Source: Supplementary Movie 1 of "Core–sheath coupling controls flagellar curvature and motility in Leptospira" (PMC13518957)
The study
Leptospira are spirochaete bacteria with one flagellum at each cell pole, enclosed in the periplasm inside the cell body. The filament has a core of flagellin (FlaB) proteins covered by a sheath of other proteins. The authors study filament structure in a saprophytic and a pathogenic species, and test mutants for motility and infection.

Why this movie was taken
It compares living cells of the pathogen Leptospira interrogans (serovar Manilae) with and without FlaB1, one of its four FlaB isoforms. Left panel, labelled WT: wild type. Right panel, labelled flaB1-: a mutant with the flaB1 gene disrupted by a transposon. Cells are in liquid medium under a darkfield microscope; there is no fluorescent marker, and bacteria appear bright on a dark background because they scatter light. Each panel has a white scale bar; its length is not stated in the text available. No clock is printed, and the frame interval and playback speed are not given.

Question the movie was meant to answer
How do cells of each strain move in liquid medium, and do the two strains differ?

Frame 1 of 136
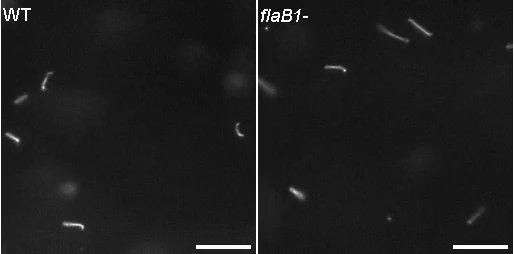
Each Leptospira cell is a thin helical rod driven from inside: at each pole a motor turns one short flagellum lying between the cell body and the outer membrane. In normal leptospires, the stiff, curved filament bends the pole it lies in, and its rotation makes that end gyrate while the body rolls. From other work, a swimming cell carries a spiral at its leading end and a hook at its trailing end, and cells with both ends alike tend to spin in place. The filament must therefore be built properly to bend the pole and transmit torque. The experiment asks whether that fails without FlaB1, or whether the other three core flagellins can compensate.

At this moment, several wild-type cells show bent ends: one has a sharp terminal hook, another is bent near its ends, and a third is curved into a C, which fits flagella shaping the poles. Most in-focus mutant cells look straighter, yet one also has a bent end, so pole bending may not be lost entirely. Tilt and defocus also affect apparent shape and length, and the sample is small. A single frame cannot show rotation or swimming, so motility in both strains remains open.

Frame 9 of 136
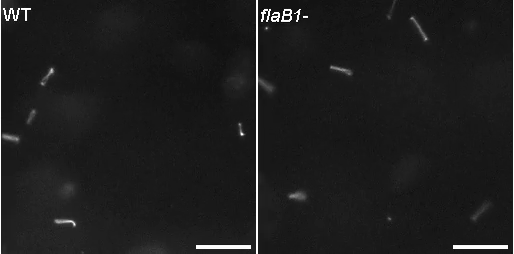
Wild-type flagella are now visibly turning the cell ends. In the lowest wild-type cell, the hooked pole points to one side, appears straight, swings to the opposite side, then returns, as expected if a bent end is gyrating and seen side-on. The cell meanwhile advances nearly half a body length with the hook trailing, which fits the known swimming arrangement, although its leading spiral is not resolved. Its dimmer neighbour swims about one body length along its own axis while its course bends through well over 90°, so wild-type thrust can steer as well as propel.

The mutants are not motionless. One swings round and travels about a body length, partly leaving the field, while the cell beside it swings back and forth; another has an end that alternates between bent and straight. FlaB1 loss probably leaves some working filament, perhaps built from the remaining flagellins. Local flow or Brownian turning could still contribute, and with no known frame interval, speeds cannot yet be compared.

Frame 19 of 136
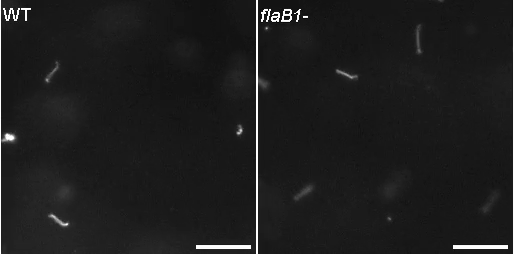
Mutant poles now look bent and driven, not just drifting. In one flaB1- cell the hooked end points to one side, blurs, then points to the opposite side, while the rest of the body turns little. That side-switching resembles wild-type gyration and is hard to explain by flow or Brownian turning of the whole cell. The mutant cell beside it also develops bent ends as it swings round, weakening my first impression that mutants are straighter. Other flagellins probably still form a filament able to bend the pole.

Gyration does not guarantee fast travel in either strain. The lowest wild-type cell keeps flipping its hook and turns more than 20°, at times with both ends bent, but gains only about a third of a body length, hook still trailing. The short C-shaped cell reverses its curve almost in place. The dimmer wild-type cell keeps swimming, more than another body length, until it overlaps a neighbour; contact or different depths are both possible. The mutants followed shift less than a body length, too few to establish a difference.

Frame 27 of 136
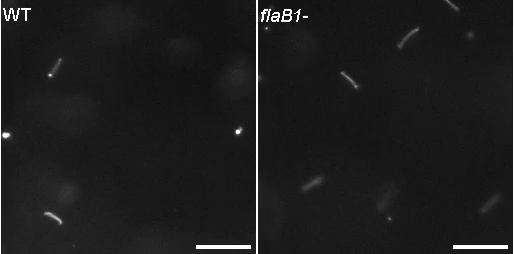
Two FlaB1-less cells now advance along their own long axes, the first sign here that mutant rotation is converted into swimming. One enters the field end-first, and a defocused cell moves roughly half a body length forward. The other mutants turn or hardly shift, so a shared current is an unlikely cause, though local flow is not excluded. Another mutant keeps its hooked end in place while the rest of the body swings through about 45° around it, mostly late and quickly. Unequal thrust from the two poles could do this, as could that end touching the glass.

Wild-type cells do no better over this stretch. The lowest one blurs to a doubled outline, straightens and then arches, as a rolling curved body would, yet gains only about a quarter of a body length, hook trailing. The short C-shaped cell collapses to one or two spots, so it is probably seen nearly end-on, and the shapes of its two ends cannot be compared.

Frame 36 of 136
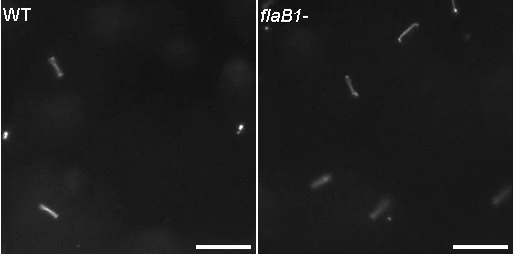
Three FlaB1-less cells swim along their own axes in different directions, strengthening the case that the mutant flagellum still produces thrust. Two defocused cells advance roughly half a body length, one partly leaving the field. The cell between them moves about as far the opposite way and comes closer to focus, so it is also changing depth. Opposed, axis-aligned paths argue against one shared current, though depth-dependent flow remains possible. In focus, one mutant's hook keeps switching sides while the body turns and shifts about a third of its length; another wobbles and ends with both poles bent. The cell that had entered end-first now mostly pivots, so its advance was not sustained.

The lowest wild-type cell reverses its curvature, as expected of rolling, and gains about a third of a body length. The other elongated one steadily turns more than 50° in place, with broadened ends suggesting gyration at both poles. Progress is patchy in both strains, with no clear motility defect so far.

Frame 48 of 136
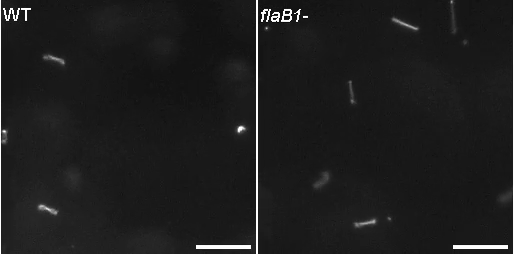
Without FlaB1, the periplasmic flagella still drive sustained swimming. The mutant at the bottom of its group keeps travelling in the direction it took earlier, covering almost a body length as it comes into sharp focus, then swings to a new heading. Another enters end-first at the top, slowly and then faster, for about two-thirds of a body length. The particle beside the first swimmer stays put and the one near the second drifts much less, weakening flow as the cause, although particles may be stuck or at another depth.

Other mutants rotate without sustained travel. One turns about 65° around a nearly fixed end while its bends straighten, which unequal polar thrust or a tether could explain. Another hook flickers while its cell shifts about a third of a length, hook end first, unlike the expected trailing hook; drift may contribute.

The upper wild-type cell turns about 45°, with both ends repeatedly bending; the lowest changes outline almost in place. Mutants travel farther here, but the sample is too small to rank the strains.

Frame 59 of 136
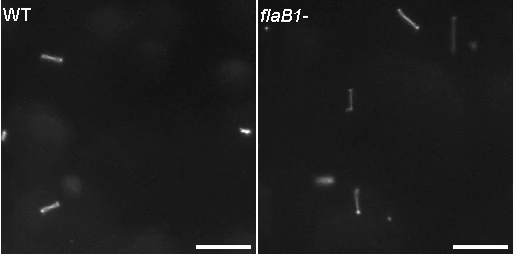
Without FlaB1, a leptospire can still steer as it swims. The lowest in-focus mutant turns steadily through nearly 100°, then slows its turn and advances along its new axis, shifting about one body length overall. Its broader, probably bent end leads and its compact bright end trails. The mutant at the top edge also advances end-first by about half a length, mostly early, then stalls. The particle beside the first cell stays put and the one near the second drifts sideways, so a shared flow explains neither path well. Probably the two polar flagella keep shifting their balance of thrust, though glass contact could also stop or turn a cell.

The centre mutant's hook still switches sides as the cell creeps hook-first. Its defocused neighbour turns about 45° in place.

The lowest wild-type cell turns about 45° early, then holds its heading; the upper one flexes its ends in place. The short C-shaped cell shrinks to a spot, then reopens as an arch, supporting the end-on view. These wild-type flagella drive rotation with little travel here.

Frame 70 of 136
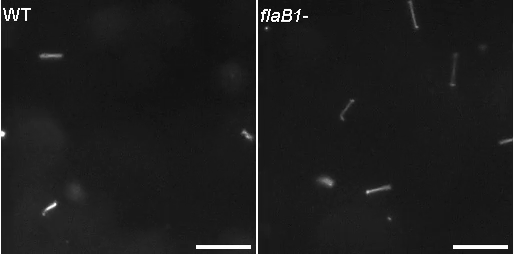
Loss of FlaB1 leaves the polar flagella able to push and steer at once. The lowest in-focus mutant turns through about 80° while advancing roughly a body length, its broad end still leading; the turn slows late, but the travel does not. The faint mutant near the top swims steadily along its axis for almost a length, its ends becoming clearer as it nears focus. The particle beside it drifts sideways, so flow is a poor explanation. A further mutant enters end-first.

The centre mutant's hook points to one side, contracts to a bright spot, then points to the other. The spot is probably the hook seen along the optical axis, which supports gyration in three dimensions. This cell again creeps hook-first, about half a length. The mutant at the top edge pivots about 30° around one end, mostly in one quick swing.

Wild-type cells still rotate with little travel: the lowest bends first one pole, then the other, and a short one passes from rod to arch to zigzag.

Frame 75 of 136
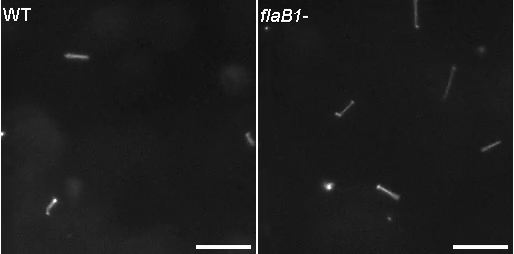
A wild-type leptospire now turns flagellar rotation into a fast, straight run. The upper cell glides just over one body length along its own axis, at near-constant pace and heading. Its thinner end leads and its trailing end looks broad, sometimes forked, probably because a bent pole is gyrating there, though no leading spiral is resolved. This cell had hardly travelled before, so rotating with little travel was a state it could leave, not a limit of the strain. The lowest wild-type cell still flips its bent pole almost in place.

The FlaB1-less cell that was entering swims along its axis for nearly a body length. If the panels share frame rate, its pace is about two-thirds of the wild-type one, so the remaining flagellins probably support substantial thrust. The lowest in-focus mutant still advances broad end first, slower, while turning about 40°. The centre mutant's hook keeps changing sides with little travel, and the defocused mutant shrinks to a compact bright spot, probably tipping nearly end-on. Both strains thus mix swimming and spinning.

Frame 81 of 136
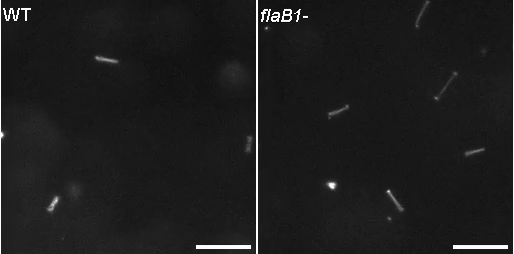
The upper wild-type flagella keep producing net thrust: the cell holds its pace over about one and a quarter body lengths, its heading bending only slightly. Its trailing end stays broad and its leading end thin, so the asymmetry between poles has persisted with the run, as expected when the two ends contribute unequally. The lowest wild-type cell still bends and straightens almost in place.

The swimming FlaB1-less cell also keeps advancing, covering about 60% of the wild-type distance, and its axis rocks as it goes. It is again the slower of the two, though one cell per strain cannot separate a defect from ordinary variation. The lowest in-focus mutant advances nearly half a length, turning about 20°, while the centre one creeps hook-first as its hook changes sides. At the top edge, a mutant stays nearly still, then swings about 25° around its lower pole late on. That pole has kept to one spot since about frame 20 while the body swung more than halfway round it, so a tether is now likelier than a changing balance of polar thrust.

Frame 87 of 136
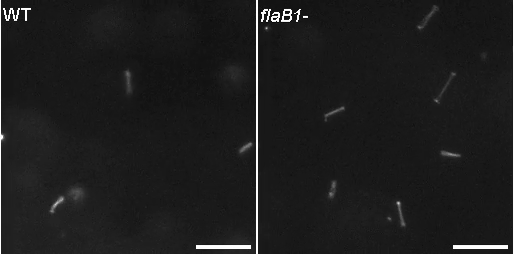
The upper wild-type leptospire now steers sharply without an obvious drop in pace. It covers about 1.3 body lengths and turns through roughly 75°, gently at first and then ever more tightly. As the turn tightens, its ends look less different and the cell dims, so the balance of polar thrust is probably shifting, though defocus from a change in depth could also blur that asymmetry. The short wild-type cell near the edge turns about 45° in the same sense along a small arc.

The swimming FlaB1-less cell also covers about 1.3 of its own, shorter-looking lengths, turning about 25°. Its displacement is roughly four-fifths of the wild-type one, so the gap has narrowed. The lowest mutant advances over half a length, broad end still leading.

The compact mutant spot lengthens into a rod, confirming that the cell had tipped nearly end-on. The centre mutant's hook switches sides almost every frame and is sometimes forked within one frame, so it probably gyrates faster than the camera samples; in other work, spiral ends gyrate at about 50 Hz (PMC8837006). The lowest wild-type cell still flexes almost in place.

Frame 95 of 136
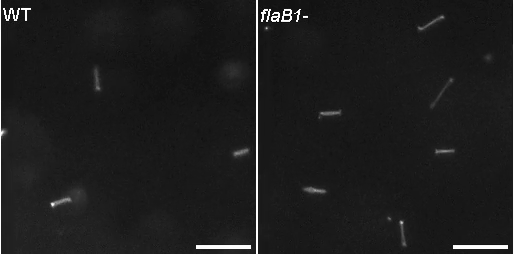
A wild-type leptospire reverses its course without stopping: the upper cell swims a U-turn, its heading swinging nearly 180° at a fairly steady rate along an arc approaching two body lengths. Its axis follows the path throughout, so the turn is propelled; the cell does not pivot in place or swap its leading end. One explanation is sustained off-axis thrust from a bent pole; hydrodynamic attraction to the glass can also curve paths.

FlaB1-less cells still swim and steer. The lower-left mutant curves through almost 90° over about 0.8 of a length, covering roughly half the wild-type path, while the lowest mutant moves nearly as far on a straighter course past a stationary particle. Another mutant advances about a third of a length, then stalls and creeps slightly back, perhaps as its polar thrusts rebalance.

The lowest wild-type cell's hook alternates with a bright tip as the body turns about 30°, suggesting pole gyration like the centre mutant's. It also creeps about a quarter-length away from that hook. At the start it crept the other way with its opposite pole hooked, so its hook has trailed in both directions.

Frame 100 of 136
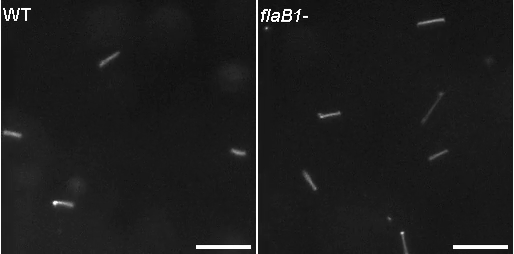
The wild-type flagella keep pushing while easing the upper cell out of its turn: it covers about one body length, turns roughly 60° more at first, then straightens late without slowing. Its trailing end is again the broader, sometimes forked one, a difference that was not clear during the tightest part of the turn; whether pole shape changed or only its view is uncertain. A second wild-type cell swims in end-first for most of its length, quickly then more slowly, while its axis turns about 35°. It is probably the cell that had stood nearly end-on at that edge and has now tipped back into the plane. The lowest wild-type cell still gyrates its hook almost in place.

FlaB1-less cells also propel themselves. The faint long one slides about half its length along its axis, roughly three-quarters of the upper wild-type displacement, if the panels share timing. The lower-left mutant curves about 50° and covers less ground, broad end first. The centre hook still switches sides. The top mutant straightens as it swings nearly 20° in one step, then holds still, so its rotation may have paused, although a tether could also hold it in place.

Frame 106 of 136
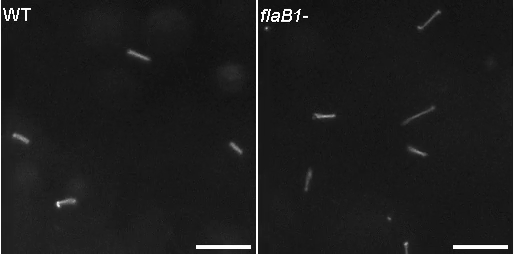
Wild-type and FlaB1-less flagella both drive cells along curved paths, and the four clearest swimmers all turn clockwise as imaged. The upper wild-type cell travels about 1.2 body lengths without slowing and turns through roughly 50°, mostly midway, so its earlier straightening was only a pause. The second wild-type cell advances about half a length, curving about 20°. The mutant below the faint long one accelerates over about one length, bending its course by about 50°, while the faint one gains half a length and turns 30°. Earlier swimmers of both strains also curved this way, so chance is a weak explanation. A rolling body dragging against nearby glass could set the sense, as in E. coli, which circles clockwise seen from above a solid surface (PMC13078776).

Other mutants travel little. The lower-left one turns about 45°, inches forward, then slips back; the centre one creeps hook-first. The top one swings back about 30° against its usual sense within two frames, around the same held pole, then holds still. The short wild-type cell near the edge turns another 30°, now well round a clockwise circle with a radius of only about half its length.

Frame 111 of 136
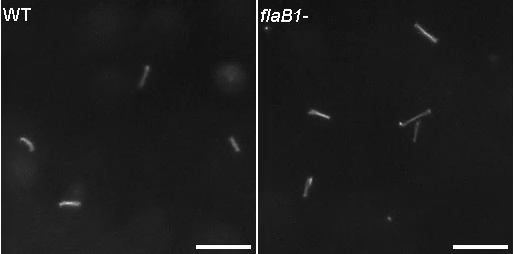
Flagellar torque keeps turning cells of both strains, and almost all in the same sense, which makes chance a weaker explanation and drag against one nearby glass surface a better one. The upper wild-type cell covers about one body length while steadily turning through roughly 90°. The curving FlaB1-less swimmer also covers about a length, turning nearly 80°, mostly early, and for a few frames it matches the wild-type pace; it then slows and holds its heading as it nears the long mutant, although the two may lie at different depths.

The long mutant first gains about a fifth of its length, its leading pole broad. That pole then shows a sharp hook, and the cell stops and starts to back away, so the hook now trails. A change in pole shape could have reversed it, though the pole also comes into focus here.

The top mutant stays still, then arches and whips through nearly 90° around the same held pole before straightening. Repeated swings about one fixed spot favour intermittent torque on a tethered cell, though adhesion itself is not visible. The centre mutant still creeps hook-first, while another wild-type cell passes from rod to arch as it advances under half a length.

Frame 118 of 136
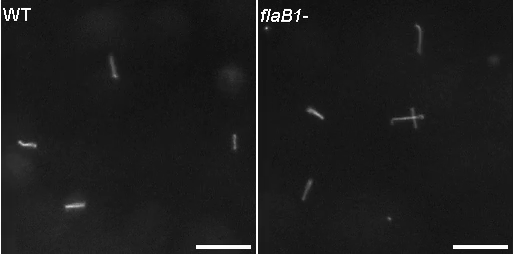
The upper wild-type cell keeps circling under steady flagellar thrust: it covers nearly two body lengths at a roughly even pace while its heading swings through about 150°. Its trailing end is now the compact, bright one, finally showing a small hook, while its leading end looks broader; this reverses the asymmetry I reported earlier and better fits the known spiral-leading, hook-trailing arrangement, though focus affects it.

Without FlaB1, one cell swims across the long mutant for about two-thirds of its length, mostly early. Neither cell is visibly knocked aside, so they probably lie at different depths. The swimmer turns about 20° against the sense of the other turning mutants and the circling wild-type cell, so the shared handedness is not universal. The long mutant keeps backing slightly while its near pole is hooked; then the hook gives way to a broad, tapering end and the cell advances about a third of its length that way, until the hook reappears and it stops.

The top mutant turns about 50° around its hooked, held pole, pausing midway, as expected of a tethered cell. The lowest wild-type cell's hook still flips while it gains about a quarter-length, hook trailing.

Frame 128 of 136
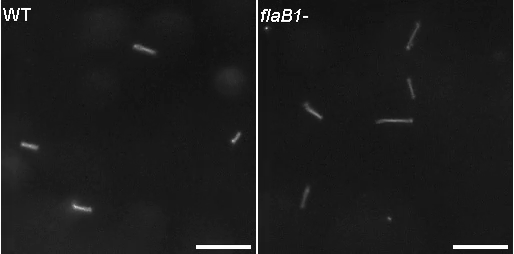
Without FlaB1, a pole's shape and the cell's travel again change together. The long mutant barely shifts, even slips slightly back, while its near pole is hooked; the hook then fades, and the cell accelerates toward that end, gaining about 0.4 of its length, mostly late. In normal leptospires a leading pole switches from hook to spiral for swimming, so a similar switch is plausible, though a hook turned toward the viewer would look the same and no spiral is resolved. The cell crossing it swims clear, covering about 1.5 of its own, shorter lengths; neither is deflected, supporting separate depths.

The top mutant arches and rocks to and fro by about 25–30° around the same held pole, which is now its upper end because the body has swung round it. This is less like the earlier swing-and-stop, and fits gyration of a held cell or torque changing direction.

The upper wild-type cell keeps circling at a steady pace, compact end trailing, turning about 120° along nearly two body lengths. Another wild-type cell alternates between zigzag, arch and rod almost in place, so both strains still mix swimming and gyration.

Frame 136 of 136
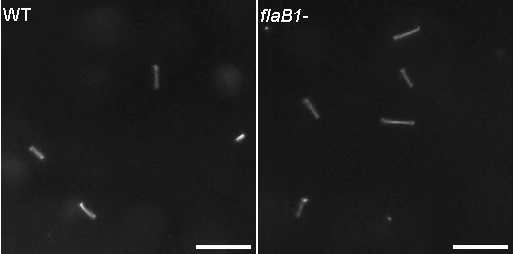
FlaB1-less flagella still produce thrust at the movie's end, and the long mutant again links pole shape to direction. It keeps advancing for about a sixth of its length, then its leading pole bends into a small hook and it backs away, gaining about a fifth of a length with that hook trailing. It also backed away from this pole when hooked around frames 109–114, which strengthens the idea of a pole-shape switch setting direction, though no spiral is resolved. The lowest mutant moves about half a length with its compact bright end trailing. The cell that crossed the long one slows to about half a length, while the top mutant turns steadily through 45° around its held pole.

The upper wild-type cell continues circling, covering about 1.3 lengths through 70°, compact end trailing; the lowest gains about a quarter-length while flexing and turning.

Overall, FlaB1 is dispensable for gyration, steering and swimming here, probably because other flagellins build a working filament. That is not a given: in L. biflexa, losing one abundant FlaB isoform removed the flagella (PMC5953323). The wild-type circler travelled farthest over this last stretch, but these few cells cannot exclude a modest speed defect.

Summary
Leptospira swims by turning one flagellum inside each cell pole. The filament bends its pole; rotation makes the end gyrate and rolls the body, and from other work, unlike ends (leading spiral, trailing hook) give net thrust (PMC8837006). No clock is printed, so times are frame numbers. From frames 1–9, wild-type hooks switched sides, as gyration predicts; mutant hooks did so by frame 19. One wild-type cell swam a curved path of about two body lengths in frames 1–16. FlaB1-less cells swam along their axes in different directions by frame 36, then steered through 80–100° (frames 48–70), while wild-type cells mostly gyrated or crept. From about frame 70 the upper wild-type cell ran at a steady pace, made a U-turn (frames 87–95) and kept circling to frame 136; a short wild-type cell turned most of a much tighter circle. Over frames 75–118, mutants also swam, curved or stalled. Near the end, a long mutant repeatedly advanced when one pole was unhooked and stopped or backed away when it was hooked. Both strains mixed swimming with rotation in place, probably as the balance between polar thrusts shifted; one mutant seemed held by one pole.

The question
The movie answers this partly. Cells of both strains gyrate bent poles, swim along their axes, steer and sometimes turn in place, so the flaB1 mutant is clearly motile (frames 19, 36, 48–70, 75–87 and 111–128). Opposed paths argue against flow as the main cause. Other flagellins probably build a working filament, but the movie shows no protein; in L. biflexa, losing one abundant FlaB isoform removed the flagella (PMC5953323), so this was not assured. No consistent difference appears: mutants travelled farther around frames 48–70, one wild-type cell was usually fastest from frame 70, at about a fifth of a body length per frame, and one mutant matched that pace for several frames (about 103–110). With few cells, varying focus and no frame interval, a modest speed defect cannot be excluded, and infection is not tested.

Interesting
First, pole shape went with direction. The long mutant advanced toward a pole when it was unhooked and backed away when it was hooked (frames 109–114 and 131–136), with a pause while hooked between. The lowest wild-type cell crept one way with one pole hooked (frames 1–36), then the other way with the opposite pole hooked (frames 75–136). A hook–spiral switch may therefore survive without FlaB1. Confidence is moderate: no spiral is resolved, and the centre mutant crept more than three body lengths with its bent end leading, unless that end was a gyrating spiral. High-speed three-dimensional tracking of both poles would test it.

Second, most cells of both strains turned clockwise as imaged, from the first frames to the last. Exceptions were mostly slow or pivoting cells, plus one swimming mutant that turned slightly the other way by frame 118. A rolling body dragging against glass could cause this, as in E. coli (PMC13078776). Confidence in the bias is moderate, in its cause low; comparing upper and lower glass surfaces, where the sense should reverse, would test it.

Third, from about frame 20 the top mutant kept one pole at the same spot and swung its body more than once round it, mostly clockwise, in bursts separated by pauses and some backward swings. It was probably tethered there, as adherent leptospires can stay in one place (PMC7419657), with torque or adhesion varying. Non-stick surfaces, wild-type controls and fast imaging of pole rotation would separate these.

